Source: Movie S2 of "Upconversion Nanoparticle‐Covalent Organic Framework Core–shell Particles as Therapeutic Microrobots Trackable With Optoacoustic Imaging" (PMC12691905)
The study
The authors make particles about 430 nm wide, with upconversion nanoparticles inside a porous covalent organic framework, and test them as imaging contrast agents, drug carriers and magnetically steered microrobots.

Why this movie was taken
It tests the magnetic version (one half coated with nickel and gold) in a living, anaesthetised mouse. A handheld spherical array probe over the hindlimb records 3D multispectral optoacoustic tomography of the femoral vessels under pulsed near-infrared light. There is no fluorescent marker: colour shows optoacoustic signal, apparently dark purple for weak and pink to yellow for strong; blood also absorbs light, so vessels can be visible without particles. Left panel: xy-view; right panel: yz-view. Red arrows marked B give the magnetic field direction (left in xy, up in yz); a magnet beneath the mouse is meant to pull particles toward the torso. Particles are injected into the tail vein; early frames are labelled "Before injection". No clock or scale bar is visible in the frames seen; mouse strain is not clearly stated.

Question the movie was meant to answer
Does the signal in the hindlimb vessels change after particle injection under a magnetic field, and if so when, where and in which direction?

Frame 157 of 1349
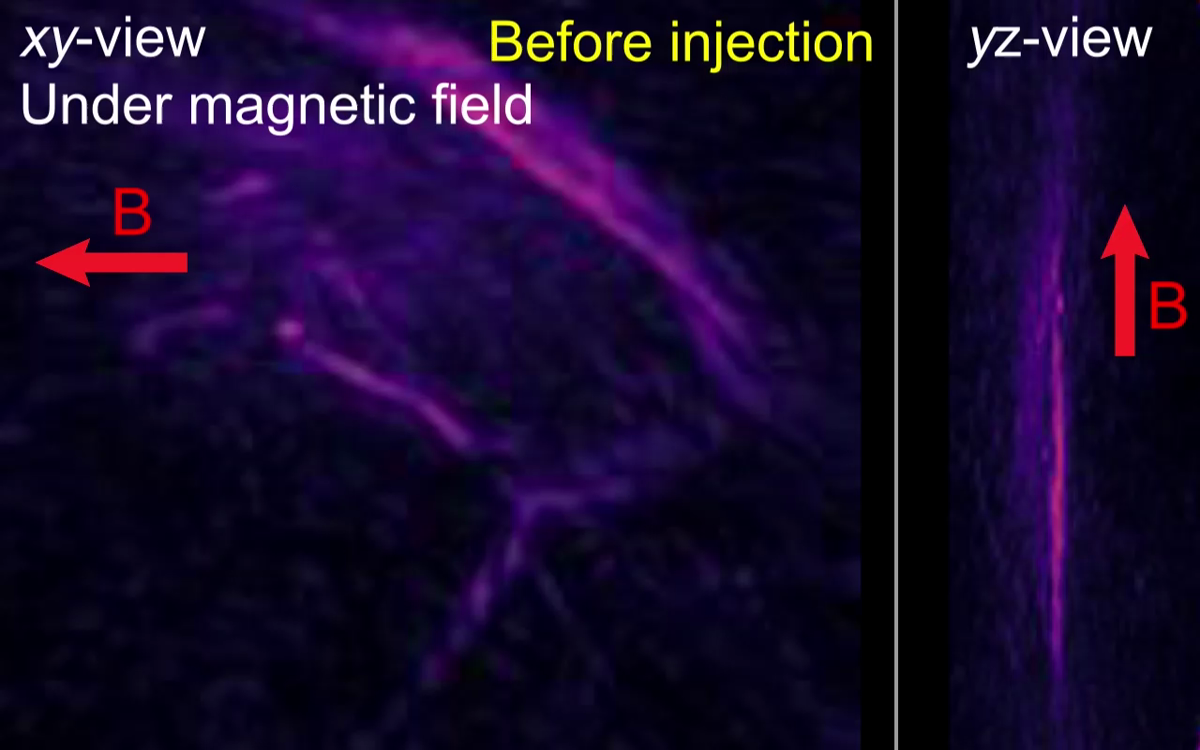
The mouse hindlimb is at baseline, with only its own blood generating contrast. Haemoglobin in red cells absorbs the near-infrared pulses, warms and expands slightly, and emits ultrasound, so blood-filled vessels stand out from the weakly absorbing muscle. One broad vessel tract crosses the limb, with a stronger core and a fainter strand alongside; this is probably the femoral artery and vein running together, though one frame cannot show flow or tell them apart. Thinner vessels, one forking, are probably muscular or cutaneous branches. In the yz-view most signal lies in a thin layer, so the visible vessels occupy a narrow depth range.

Normally the femoral artery carries blood down the leg and the vein returns it toward the torso. Particles injected into the tail vein should first pass through the right heart and lungs, then reach the leg through the artery, while liver and spleen macrophages begin removing them. The field is meant to pull them torsoward, against arterial flow but with venous return, so directed movement alone would not prove magnetic steering.

The bright point at the end of one thin branch precedes injection, so it cannot be particles; it may be a vessel turning in depth. Later gains must exceed this blood background.

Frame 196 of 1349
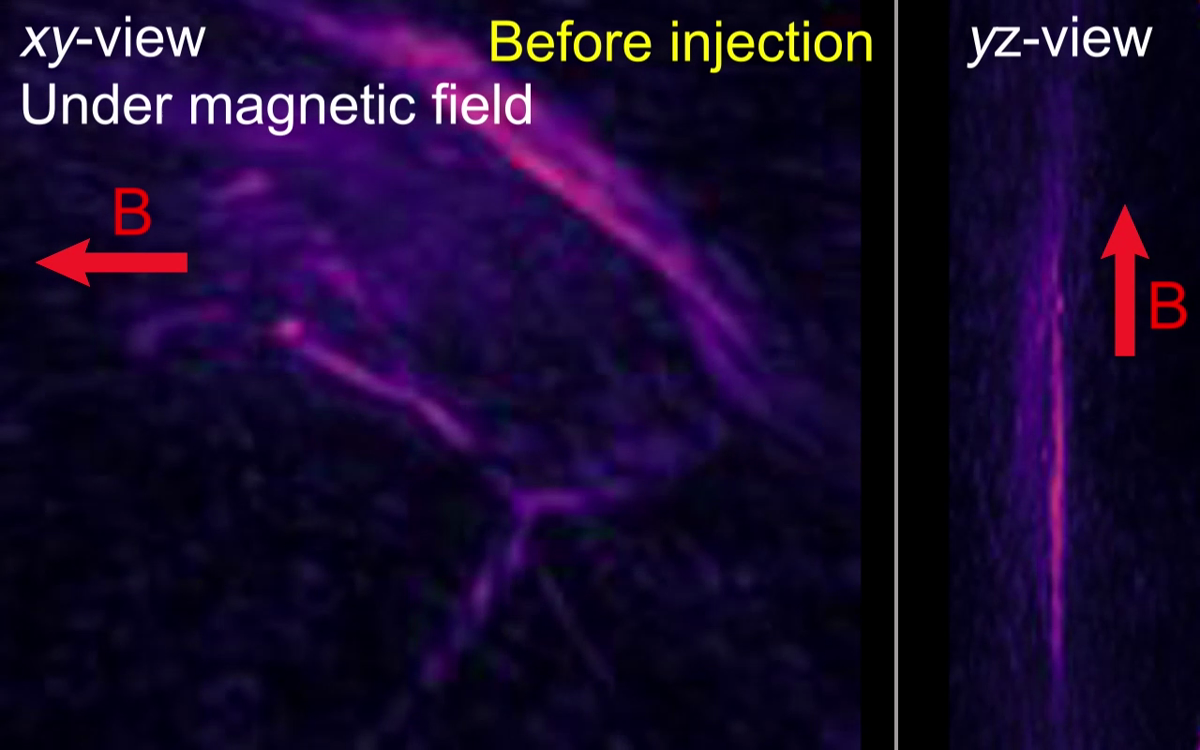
The hindlimb circulation stays at its pre-injection baseline, interrupted by one brief movement of the limb. For about 20 frames around frame 172 the core of the presumed femoral tract brightens by roughly a quarter on the display scale, while the fork and the far part of the thin branch shift by a fraction of a vessel width. Both then return, with no front travelling along the limb and no gain in the thin branches.

Particles cannot explain this, because none has been given. Brightening that coincides with displacement points to tissue moving through the probe's sensitive zone, probably with a breath, more than to a change in blood content; a laser fluctuation alone would not move vessels. Smaller frame-to-frame flicker affects all vessels together and could come from laser energy. A later particle signal should be larger, longer-lasting or clearly directional.

The field is labelled as present already, yet the blood signal shows no drift toward the torso. That fits haemoglobin's very weak magnetic response, although a steady pattern cannot reveal the flow inside the vessels.

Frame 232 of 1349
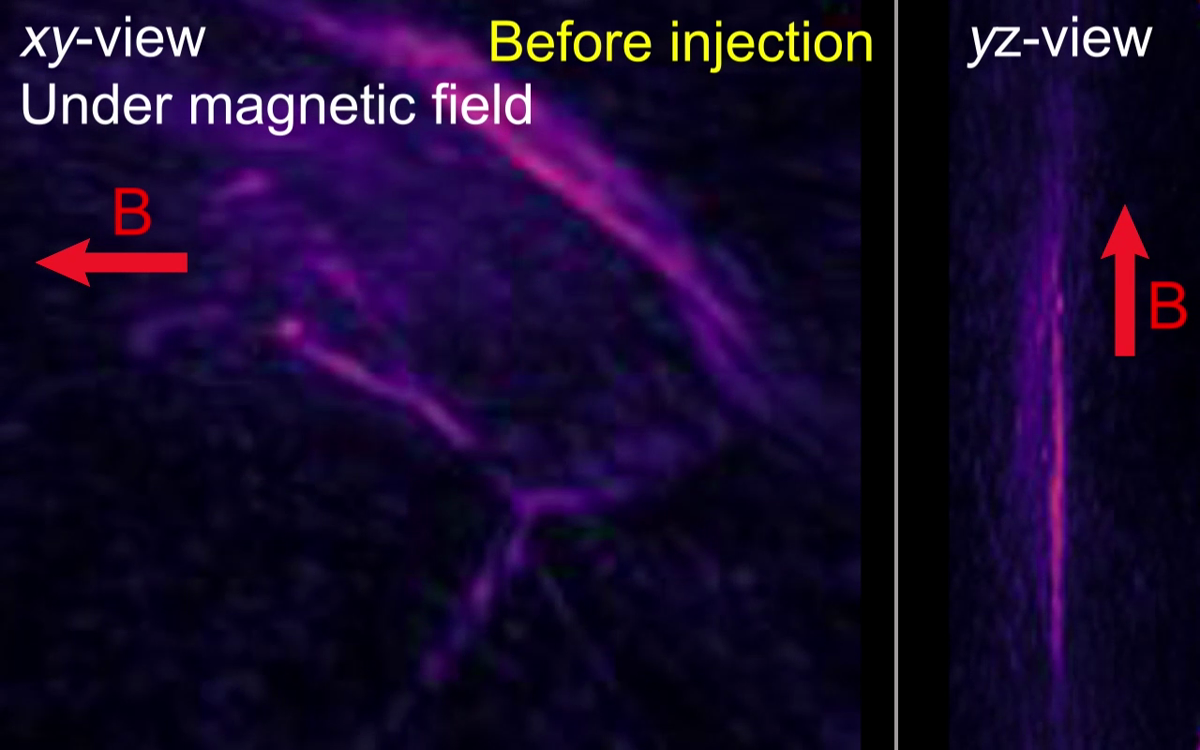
The hindlimb circulation does not visibly change over this interval. Blood still fills the same femoral tract and fine branches, and the depth layer in the yz-view holds its position. Brightness varies only slightly, without a lasting trend or a front moving along any vessel, so the small gain noted earlier in the femoral core has not developed into a sustained rise and is best read as baseline variation.

This steadiness suggests that the amount of absorbing haemoglobin in each vessel segment is roughly constant, with no strong constriction, dilation or large limb movement under anaesthesia. It does not mean the blood is still: incoming red cells replace those leaving, so even fast flow looks stationary when its haemoglobin content is uniform. A particle bolus could break that uniformity if it absorbs strongly enough to stand out from blood, and would then make transport visible.

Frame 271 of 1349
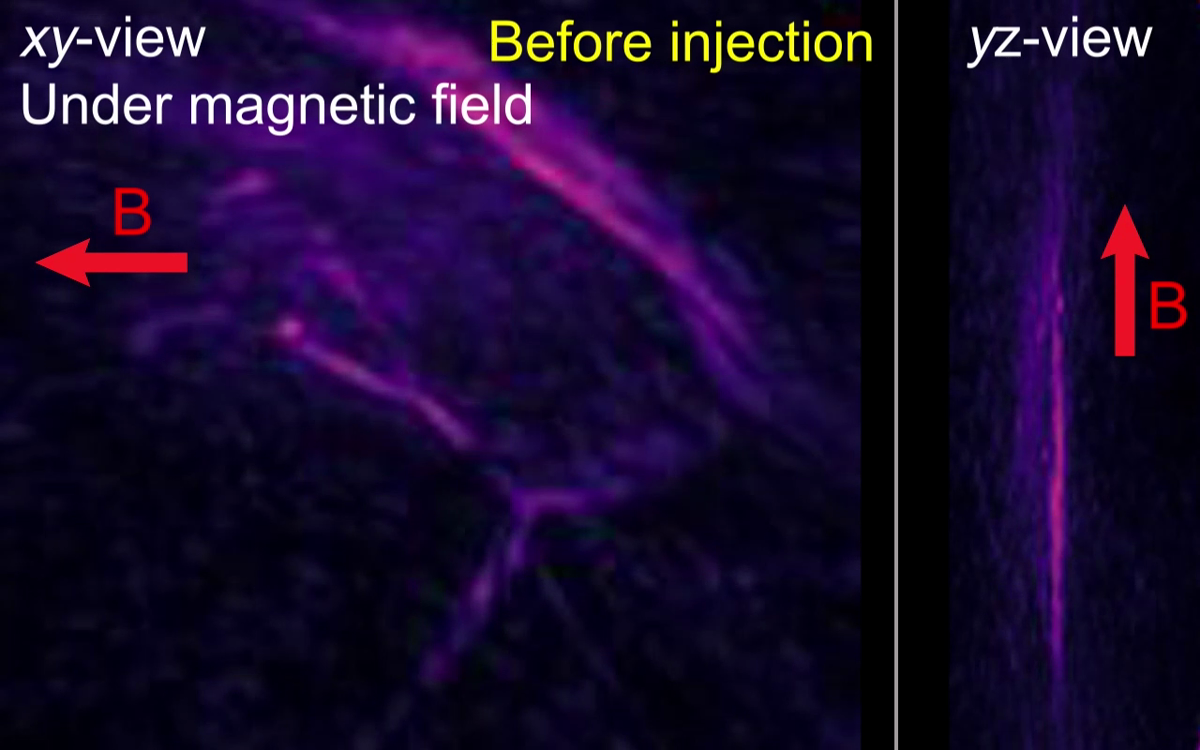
The hindlimb circulation remains at its pre-injection baseline, with the femoral tract, the fine branches and the depth layer all unchanged apart from small flicker that returns to its starting level. The blood volume and oxygenation seen by the laser are therefore probably steady, and the anaesthetised limb is lying still.

The bright point at the end of the thin branch also keeps its place and strength while blood presumably moves through the vessel. It is therefore a fixed feature of the tissue rather than something carried in the circulation. A vessel bending toward or away from the probe remains a good explanation, since more blood then lies along the line of view, but a vessel crossing or a small pigmented spot in the skin would look the same. Because this point is already strong, its brightness alone should not later be read as trapped particles; only a clear further gain would count.

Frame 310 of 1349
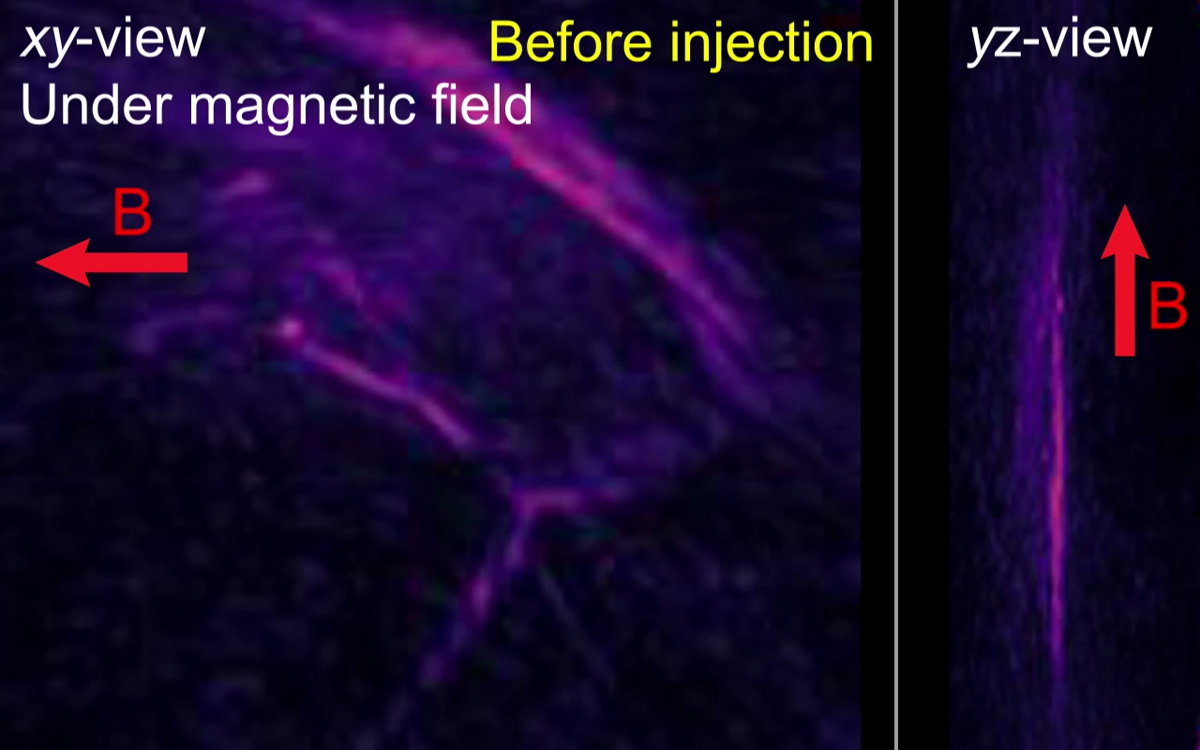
The hindlimb circulation shows no visible change and is still at its pre-injection baseline. The femoral tract, fine branches and depth layer keep their positions, and brightness varies no more than in earlier intervals, which again suggests a steady blood content in each vessel.

One lasting feature is useful for what follows: the bright thin branch fades just before the fork, and this weak stretch neither fills nor moves. A passing gap in the red-cell column or a brief constriction would be expected to shift or recover, so the stretch more likely reflects anatomy. The vessel may narrow there, or dip to a depth or angle the probe detects poorly, or the two segments may not be connected at all. If particles later light up this gap, that would support a continuous vessel; if it stays dark, that would not prove a blockage.

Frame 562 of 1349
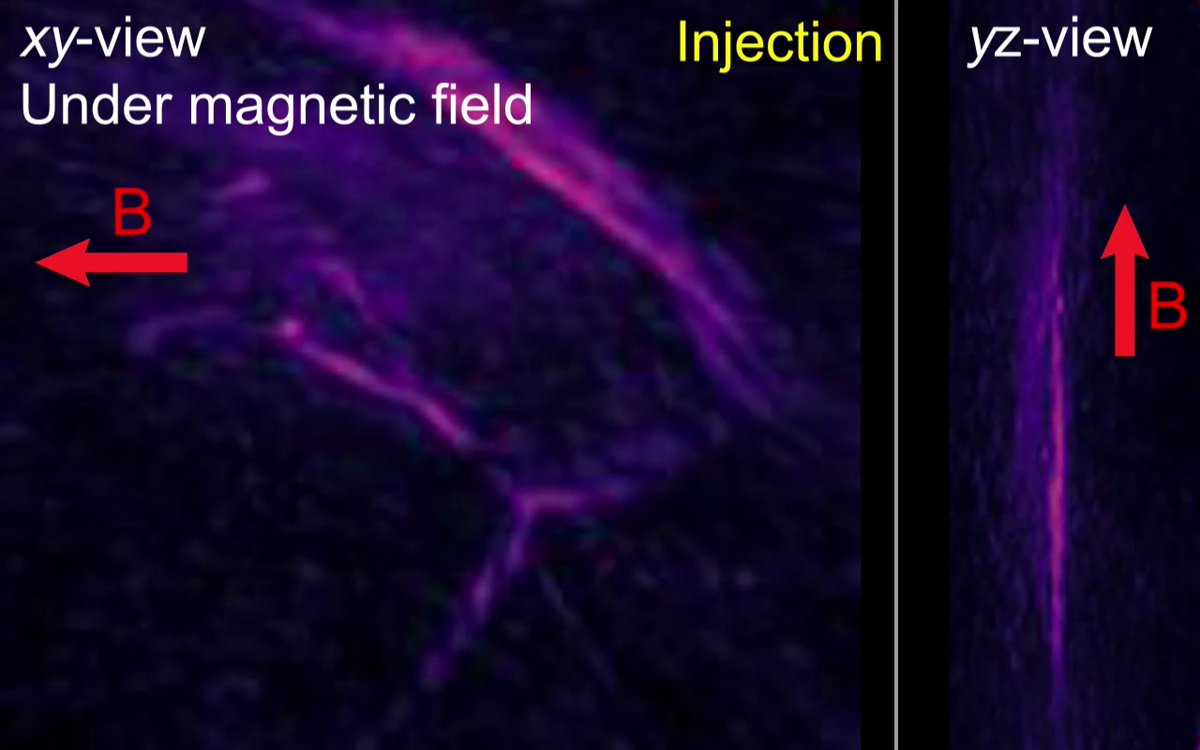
The mouse is now marked as receiving its tail-vein injection (the label appears by frame 553), but the thin branch still looks as it did at baseline, so its contrast probably still comes from haemoglobin alone. The femoral core brightened twice before the label, around frames 367 and 523, each time for about 20 frames while the limb's vessels shifted slightly and returned. Limb movement, probably with breathing, explains this better than arriving particles.

The fork has also strengthened slowly, beginning well before the injection label, with a smaller rise in the far part of the thin branch. Particles cannot have started this. The limb may have settled slightly against the probe, or local blood volume may have risen. Later gain there would need care. The side strand and the fixed bright end show no such rise.

A delay is expected. Particles must travel through the vena cava, right heart, lungs and left heart before reaching the femoral artery, which in mice usually takes seconds. At about 430 nm, single particles should pass lung capillaries, though clumps could lodge there. The absence of a clear signal so far therefore says nothing yet about delivery or magnetic steering.

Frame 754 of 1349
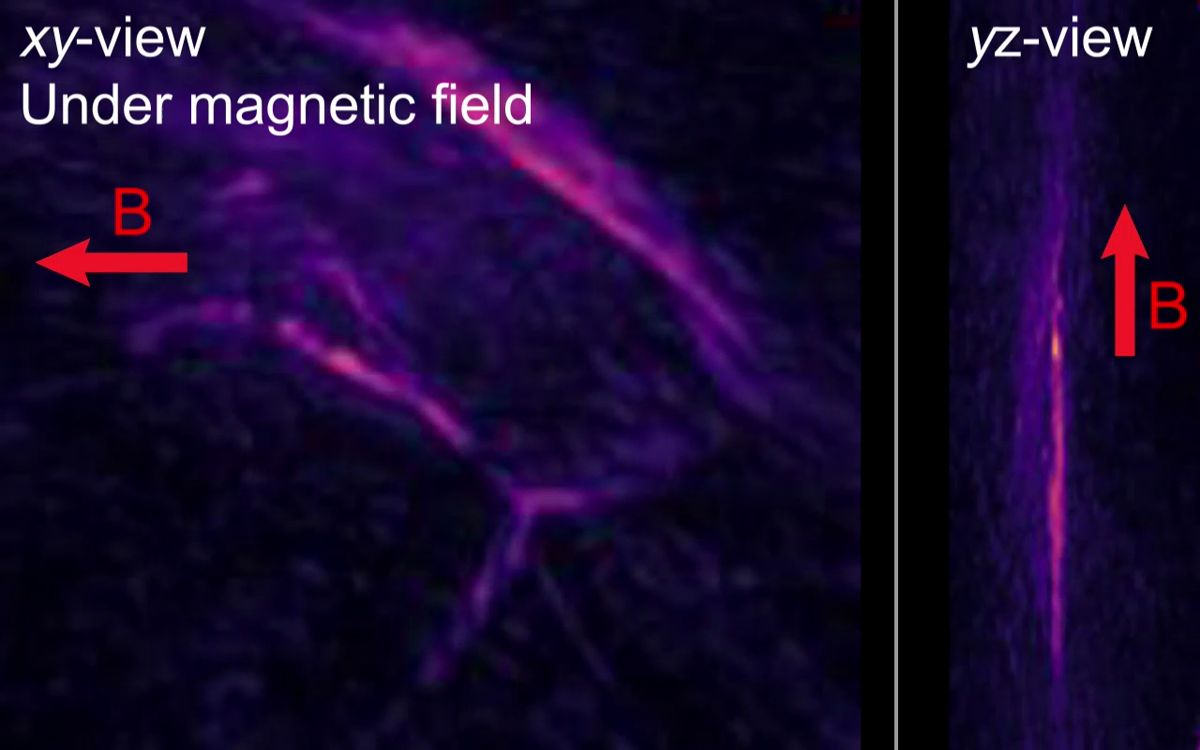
The thin hindlimb branch now carries repeated bursts stronger than its blood background, the first plausible sign of injected particles. From about frame 585, soon after the injection label appears, compact spots come and go in the branch every few frames. They grow stronger up to about frame 740, then are only moderate at frame 754, when the label has gone. The yz-view also brightens at this level along the limb. The strand beyond the bright end joins from about frame 615 and the side strand faintly from about 680.

The spots travel. A spot in mid-branch is often followed three frames later by one nearer the torso, as at frames 643 to 646 and 718 to 721, and the fluctuations as a whole show the same order, with no equal backward trend. A spot would cross the visible branch in roughly ten frames. Discrete absorbers carried by flow, probably particles or clusters, would produce this; pooled blood or tissue movement would not.

The motion is torsoward, which fits both magnetic pull and ordinary blood flow. The bright end point stays at its old level, and the femoral tract gains little. The fork continues a rise that began before injection.

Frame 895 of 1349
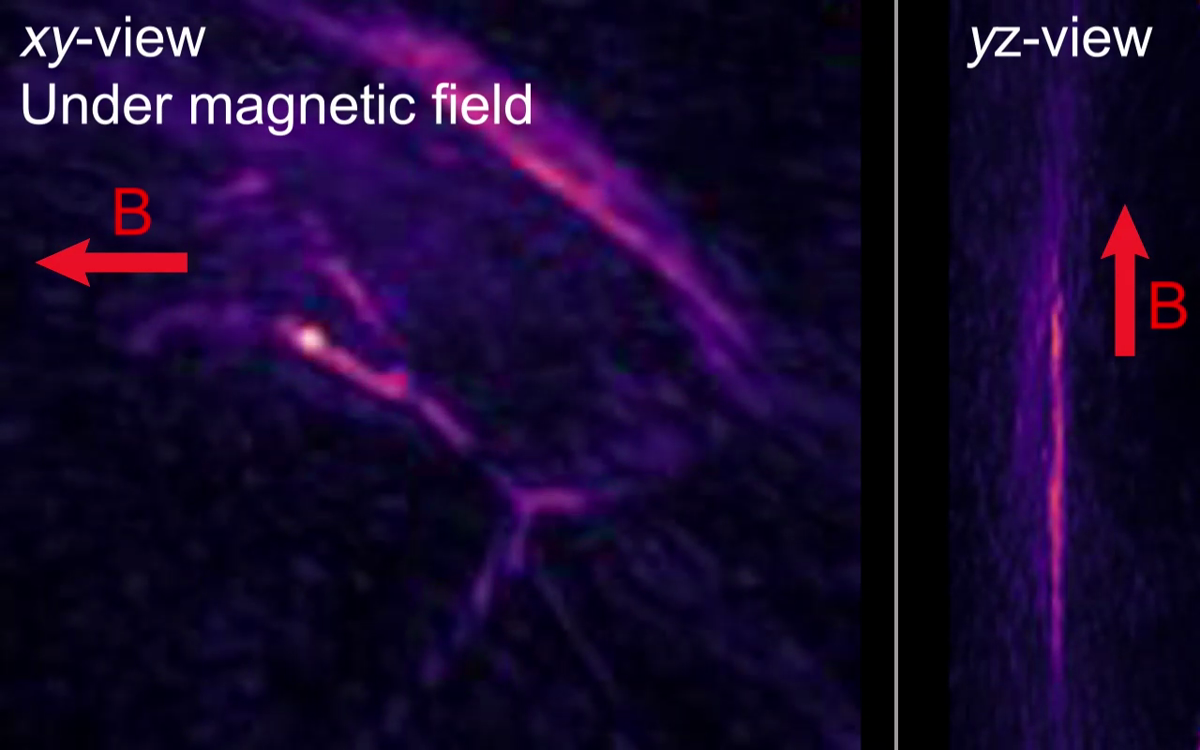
The thin hindlimb branch now carries bursts in nearly every sampled frame, and its average signal is well above the pre-injection blood level. The compact spot near its torsoward end at frame 895 is the strongest so far, though only narrowly: similar spots appeared at frames 757 and 820. This strengthens the case for particles or clusters passing in rapid succession.

Their order along the branch is torsoward. Mid-branch spots at frames 757 and 817 are each followed three frames later by a spot near the torsoward end, and the spot at 892 lies slightly farther from the torso than the one at 895. The strand beyond the end flashes strongly around frames 835 to 850 and probably continues the path. The side strand gains more often than before, but its signals do not lead those in the branch, so it is not supported as the entry route. The junction may instead be where a vessel rises from depth.

The femoral core strengthens around frame 832 only with another brief limb shift, as before injection. Torsoward movement would fit magnetic pull, but blood flow in that direction explains it equally well. Strong yz-view spots occur in this interval too, at 814 and 892 for example, so the weaker one at 895 need not mean a depth change.

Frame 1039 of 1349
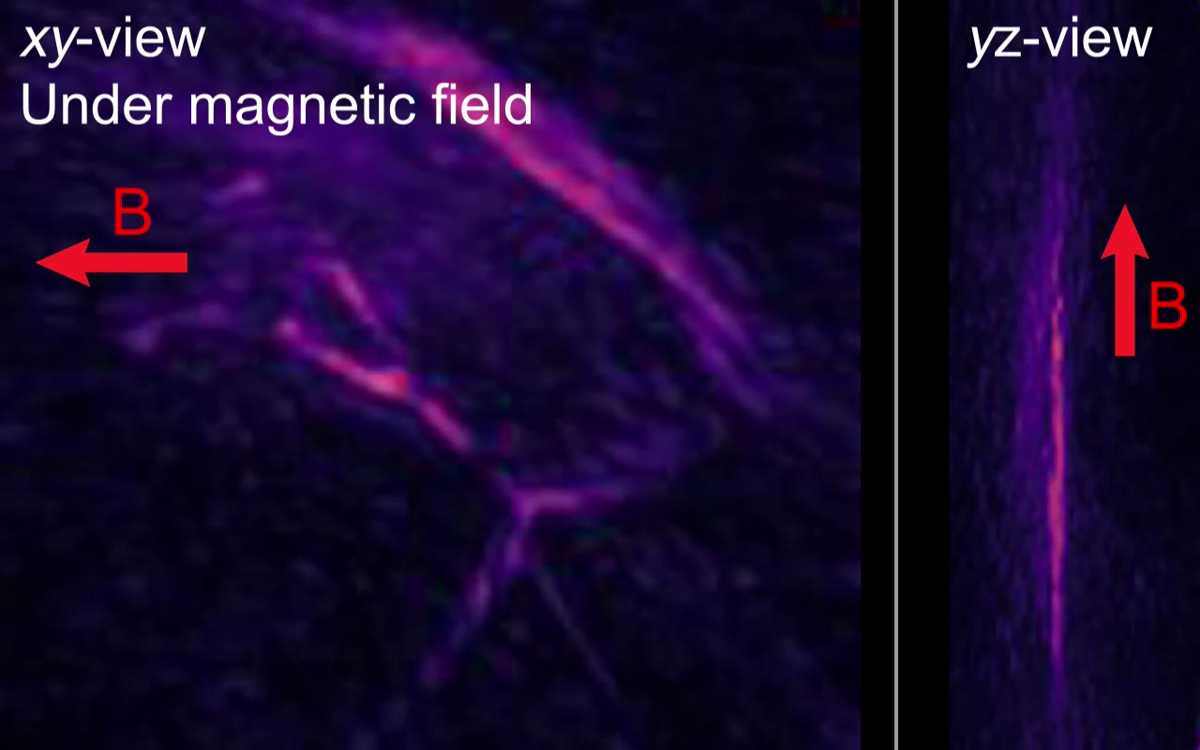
The thin hindlimb branch stays near its highest average signal, with spots in almost every sampled frame rather than one or two absorbers that arrive and clear. The weaker appearance at the end of the interval is one moment between bursts. The main new change is in the side strand, which now rises above its pre-injection range in more than half of the frames.

The torsoward order continues in individual cases: mid-branch spots at frames 916 and 1018 are each followed three frames later by one near the torsoward end. It is less distinct over this interval alone, probably because spots are so crowded that successive ones overlap. A spot that vanishes between two sampled frames has not been shown to fade in place; at the pace seen earlier it could have left the branch.

No spot stays bright at one site, so particles appear to pass through without lasting build-up under the field. The femoral core brightens near frame 985 only during another brief limb shift. The fork is nearly steady now, so the bursts remain local to the thin branch, its torsoward continuation and the side strand. Blood flow and magnetic pull are still not separated.

